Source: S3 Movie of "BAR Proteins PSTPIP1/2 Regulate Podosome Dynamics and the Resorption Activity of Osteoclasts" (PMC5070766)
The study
The authors use osteoclasts grown from the mouse cell line Raw264.7 with RANKL to study how podosomes, F-actin-rich adhesion structures, and the sealing zones they pack into are controlled, and what two F-BAR membrane-scaffolding proteins do there.

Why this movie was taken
To follow a membrane lipid and actin together in living osteoclasts, with no gene depleted. Cells were grown on glass, where podosomes form but do not pack into sealing zones. They express the GFP-tagged PI(3,4,5)P3-binding (PH) domain of Akt (presumably green), which reports PI(3,4,5)P3, and the mRFP-tagged actin-binding domain of ezrin (presumably red), which reports F-actin; yellow is overlap. Single two-colour view, apparently by TIRF microscopy. The paper states one frame per 2 s (5 min in the methods), but this file has only 26 frames, so its real interval is uncertain. No clock or scale bar is visible.

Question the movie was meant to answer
How do the PI(3,4,5)P3 and actin signals at podosomes change over time, and how do they relate to each other?

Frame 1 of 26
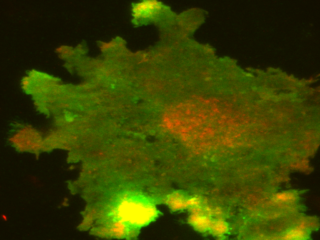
This osteoclast, a large cell made by fusion of macrophage-like precursors, is spread thin over glass and held there by its ventral membrane. Its podosomes are short-lived adhesions, each with a branched-actin core surrounded by integrins and adaptor proteins. On bone they pack into the sealing zone that encloses the resorption site; on glass they stay as clusters, rings or belts. PI 3-kinase makes PI(3,4,5)P3 in the membrane, which can recruit proteins that promote actin assembly, and phosphatases remove it. The movie asks whether the lipid rises before, with or after actin at these sites.

At the start, the two signals are already unevenly distributed. Akt-PH and the F-actin reporter are both strong in a large patch near one margin, with Akt-PH spreading beyond it as a halo, in smaller patches along the same side, and in one lobe at the opposite end of the cell. These are probably podosome-rich areas or active protrusions, though thicker or more closely attached cytoplasm would raise both signals too, and the largest patch is saturated. A central field instead holds fine F-actin puncta, with Akt-PH no stronger than in the membrane around it. It is plausibly a looser podosome cluster without PI(3,4,5)P3 enrichment. Several marginal lobes are richer in Akt-PH, others in F-actin, so lipid and actin are not simply locked together. One frame cannot give their order.

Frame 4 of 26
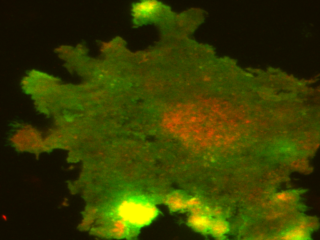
The osteoclast is building a new PI(3,4,5)P3-rich domain in its ventral membrane, between the central F-actin field and the nearby cell margin. Akt-PH there is already about half risen by frame 2, then strengthens and spreads into a diffuse patch by frame 4, with no matching rise in F-actin. Local PI 3-kinase activity outpacing the phosphatases would probably do this, with Akt-PH drawn from the cytosol onto the new lipid. Membrane settling closer to the glass could also brighten the probe, but should raise the actin reporter too. If this lipid helps start actin assembly, F-actin should follow here; so far the lipid signal has come alone.

A small site just outside the central field behaves differently. Its Akt-PH focus is present from frame 1, but F-actin gathers on it only at frames 3 and 4, so lipid was there first. The central field keeps its place, with Akt-PH no higher than around it, while its fine F-actin puncta rearrange from frame to frame, suggesting that cores turn over or shift within a lasting cluster. The actin-rich margins hold their position, so the new patch is not part of a general cell movement.

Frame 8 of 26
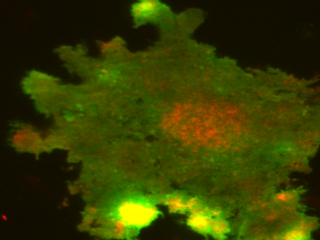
The osteoclast is letting its first PI(3,4,5)P3 domain weaken while it raises the lipid elsewhere. Akt-PH between the central F-actin field and the nearby margin peaks at about frames 5 and 6, then dims; by frame 8 it still keeps roughly three quarters of its peak contrast. Phosphatases such as PTEN or SHIP1 have probably begun to overtake PI 3-kinase there, although membrane lifting slightly off the glass could also dim the probe. F-actin has not risen at this site, so either any actin response is delayed beyond this interval or a lipid rise alone is not enough to start cores.

On the opposite side of the cell, near the base of the small lobes, Akt-PH strengthens into a diffuse patch at frames 7 and 8. One compact F-actin spot brightens inside it at the same time, though actin across the patch does not. The marginal cluster beside the saturated patch also begins to gain Akt-PH at frames 5 to 8, while its F-actin has barely started to rise. A broad lobe loses about a quarter of its Akt-PH and keeps its actin. Separate membrane regions thus gain and lose lipid at different times, pointing to local control rather than a cell-wide signal.

The central field persists as its fine actin pattern keeps rearranging, without Akt-PH enrichment.

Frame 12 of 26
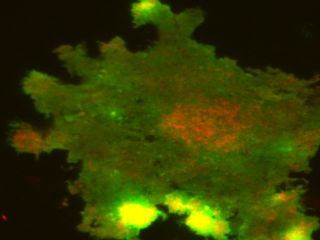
The osteoclast is now enlarging its marginal cluster, with PI(3,4,5)P3 ahead of actin. Between frames 8 and 12 the area of strong Akt-PH beside the saturated patch more than doubles, while strong F-actin grows by about two thirds and covers less ground. This fits lipid preparing membrane for actin assembly: in macrophages, PI 3-kinase acts upstream of Cdc42 and WASP in podosome assembly (PMC11933580). Parts of the cluster are saturating, and a spreading lipid halo would also arrive first.

Small foci follow other orders. Between the central field and the lobed margin, weak F-actin is visible from about frame 7 and peaks at 10, with Akt-PH strongest one frame later. A second spot, nearer the saturated patch, does the reverse: Akt-PH is strongest at frame 9 and F-actin at 10 and 11, with both still visible at 12. These may be single podosomes or small clusters, or actin-associated endocytic sites. One-frame differences are at the limit of the sampling.

The first domain has fired again: after a low at frame 9, its Akt-PH returns by frame 11 to the earlier peak, as a tighter focus, suggesting renewed PI 3-kinase activity. The diffuse patch on the opposite side has largely faded. In the central field, still without Akt-PH enrichment, F-actin puncta give way to a more streaked mesh, perhaps as cores rearrange and their linking filaments align.

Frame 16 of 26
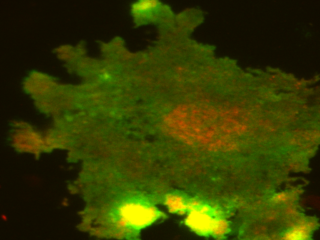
The osteoclast is filling its marginal cluster with actin behind the earlier PI(3,4,5)P3 rise. The area of strong Akt-PH is nearly steady over frames 13 to 16 while strong F-actin keeps spreading. The inner tip shows the clearest order: Akt-PH peaked at about frames 12 and 13 and recedes by 16, whereas F-actin continues to climb. Actin there lags and outlasts the lipid that accompanied its assembly, which fits a lipid trigger but does not prove one. Over the same frames, thin cytoplasm extends from the saturated patch into the notch between it and the cluster.

Small foci come and go. The compact spot in the lobed half drops to a little over a third of its peak contrast by 16 but does not vanish. The first domain disperses after its second pulse. Near the base of the small lobes, the site that carried the diffuse patch at frames 7 and 8 fires again, this time in the other order: a short F-actin bar is clear at frame 13, before Akt-PH rises over it at 15 and sharpens at 16. Actin already assembled could recruit PI 3-kinase there. A fainter Akt-PH focus appears between the central field and the cluster.

The central F-actin mesh keeps remodelling without Akt-PH enrichment.

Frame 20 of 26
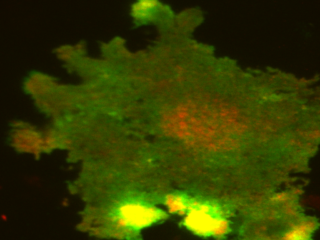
The osteoclast brings F-actin in the marginal cluster close to its full extent, as actin catches up with the PI(3,4,5)P3 that spread there earlier. At the cluster's inner tip F-actin is at its strongest by frames 19 and 20, while Akt-PH stays below its earlier peak, so this tip has passed from lipid-rich to actin-rich over several frames.

Short-lived foci continue elsewhere. The one at the base of the small lobes is strongest at frame 17, weakens at 18 and retains about a third of its peak at 19. Its F-actin bar, which preceded the lipid, is still visible as Akt-PH falls, so actin brackets the lipid burst here. The fainter focus between the central field and the cluster also weakens. A new focus between that field and the saturated patch is weak at 18 and clear at 19 and 20. It carries both Akt-PH and F-actin from its first appearance, so any lag there is too short for this sampling. A podosome or an actin-associated endocytic site could produce it.

In the central field, the streaked F-actin mesh breaks into a patchier pattern, while a few brighter actin clumps gather on its lobe-facing side by 20. Cores are probably regrouping there, still without Akt-PH enrichment.

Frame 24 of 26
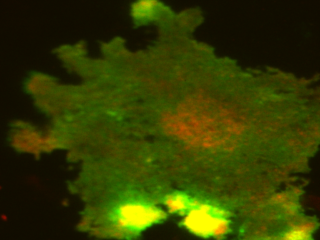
The osteoclast is renewing PI(3,4,5)P3 where actin is already assembled. At the inner tip of the marginal cluster, Akt-PH rises again by 24, passing slightly above its earlier peak, just as F-actin begins to fall from its maximum. The two signals therefore move in opposite directions: the lipid returns as the old actin starts to come down. PI 3-kinase may be starting another round of assembly, or actin loss may release a brake on the lipid. The cluster as a whole has nearly stopped gaining actin area.

Elsewhere, the compact Akt-PH spot in the lobed half, never wholly lost after its earlier burst, strengthens slightly and lengthens into a short row from about frame 22, without F-actin. Another Akt-PH focus brightens just beyond the outer side of the marginal cluster from frame 22, again with no actin rise. The mixed focus between the central field and the saturated patch holds both signals through 24, so a small actin structure can keep its lipid for several frames.

In the central field, the lobe-facing actin clumps loosen and brighter actin gathers along the edge facing the marginal cluster. Cores or their linking filaments are probably redistributing within the cluster, again without local Akt-PH enrichment.

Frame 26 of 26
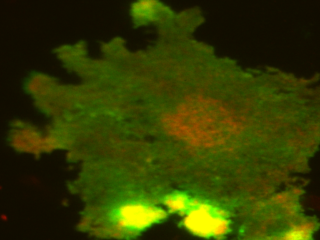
The osteoclast keeps PI(3,4,5)P3 high at the inner tip of the marginal cluster while the actin there declines. Akt-PH overlap covers the tip through frame 26 and the actin-rich spots shrink, so the tip is passing back from actin-rich to lipid-rich. PI 3-kinase probably remains ahead of the phosphatases there. The row in the lobed half does the opposite: Akt-PH is clear at frame 25 but drops by 26, with no F-actin rise following. The mixed focus loses much of its Akt-PH while its F-actin spot remains, so actin outlasts lipid there. The focus beyond the outer side of the cluster persists as lipid alone.

The central field keeps its place, still without Akt-PH enrichment. The whole cell looks softer in frame 26, so the smoother actin pattern there cannot be read as remodelling.

Across the movie, lipid appears without visible actin, before it, with it, after it, or again over standing actin. In the large marginal cluster the usual order is lipid first and actin a few frames later, but small foci elsewhere do not share it. Individual podosomes are not resolved well enough to say which order holds for one core.

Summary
In an osteoclast on glass, PI 3-kinase makes PI(3,4,5)P3 locally in the ventral membrane and phosphatases remove it, while actin structures assemble and turn over alongside. The cell largely kept its outline and renewed both signals within it. The largest change was at the marginal cluster beside the saturated patch: separate mixed spots grew into a large saturated region, Akt-PH starting at about frames 5–8 and F-actin at 8–10, with actin levelling off near 21. At its inner tip Akt-PH peaked at 12–13, F-actin at 19–20, and then Akt-PH rose again as actin fell. A diffuse Akt-PH domain between the central F-actin field and the nearby margin pulsed twice, at frames 5–6 and 11, and was gone by about 17, with no F-actin rise. Smaller foci flared in the lobed half (peak 11), at the base of the small lobes (8, then 17), and between the field and the saturated patch (from 18–19). The central field kept its actin, shifting between puncta and mesh, with Akt-PH no higher than around it. The uncertain interval means these frames cannot be turned into lifetimes.

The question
The movie answers it partly. Both signals change locally, and their relation depends on the site. In the marginal cluster Akt-PH usually led F-actin, by about two to three frames overall and about seven at the inner tip. That fits work in macrophages placing PI(3,4,5)P3 upstream of Cdc42 and WASP in podosome assembly (PMC11933580). Elsewhere the order differed: actin came before lipid at the base of the small lobes (13 against 15), both appeared together at 18–19 in the mixed focus, where actin outlasted lipid, and the twice-pulsing domain raised no actin. I therefore saw no single order for the whole cell. Individual podosomes are not clearly resolved, the brightest sites saturate, a spreading lipid halo can look like a lead, and short lags would be missed. Nor does timing show that lipid causes assembly. Unsaturated separate-channel traces from single podosomes, with acute PI 3-kinase inhibition, would be needed.

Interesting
First, the inner tip goes lipid-rich, actin-rich, then lipid-rich again, and several sites fire twice in the same place. This could be delayed negative feedback, with actin or its partners ending the lipid pulse that preceded it. Confidence is good for the sequence at the tip, low for the mechanism. Longer movies with latrunculin or PI 3-kinase inhibitors would test it.

Second, lobes change one signal at a time. One broad lobe loses more than half of its Akt-PH over the movie at nearly constant F-actin, while a small neighbour's F-actin falls, recovers and falls again at nearly steady Akt-PH. Lipid and actin can evidently be set separately at the margin. Confidence is moderate, since thickness and focus also vary. A membrane marker would test it.

Third, the central field may use a different lipid or little signalling. The Akt PH domain also binds PI(3,4)P2 (PMC6599160), so the lack of enrichment argues against a local excess of either lipid, but not against a basal level hidden by cytosolic probe. The field may also be a looser structure than the bright marginal clusters. Confidence is moderate. Vinculin, PI(4,5)P2 probes and PI 3-kinase inhibition would test it.

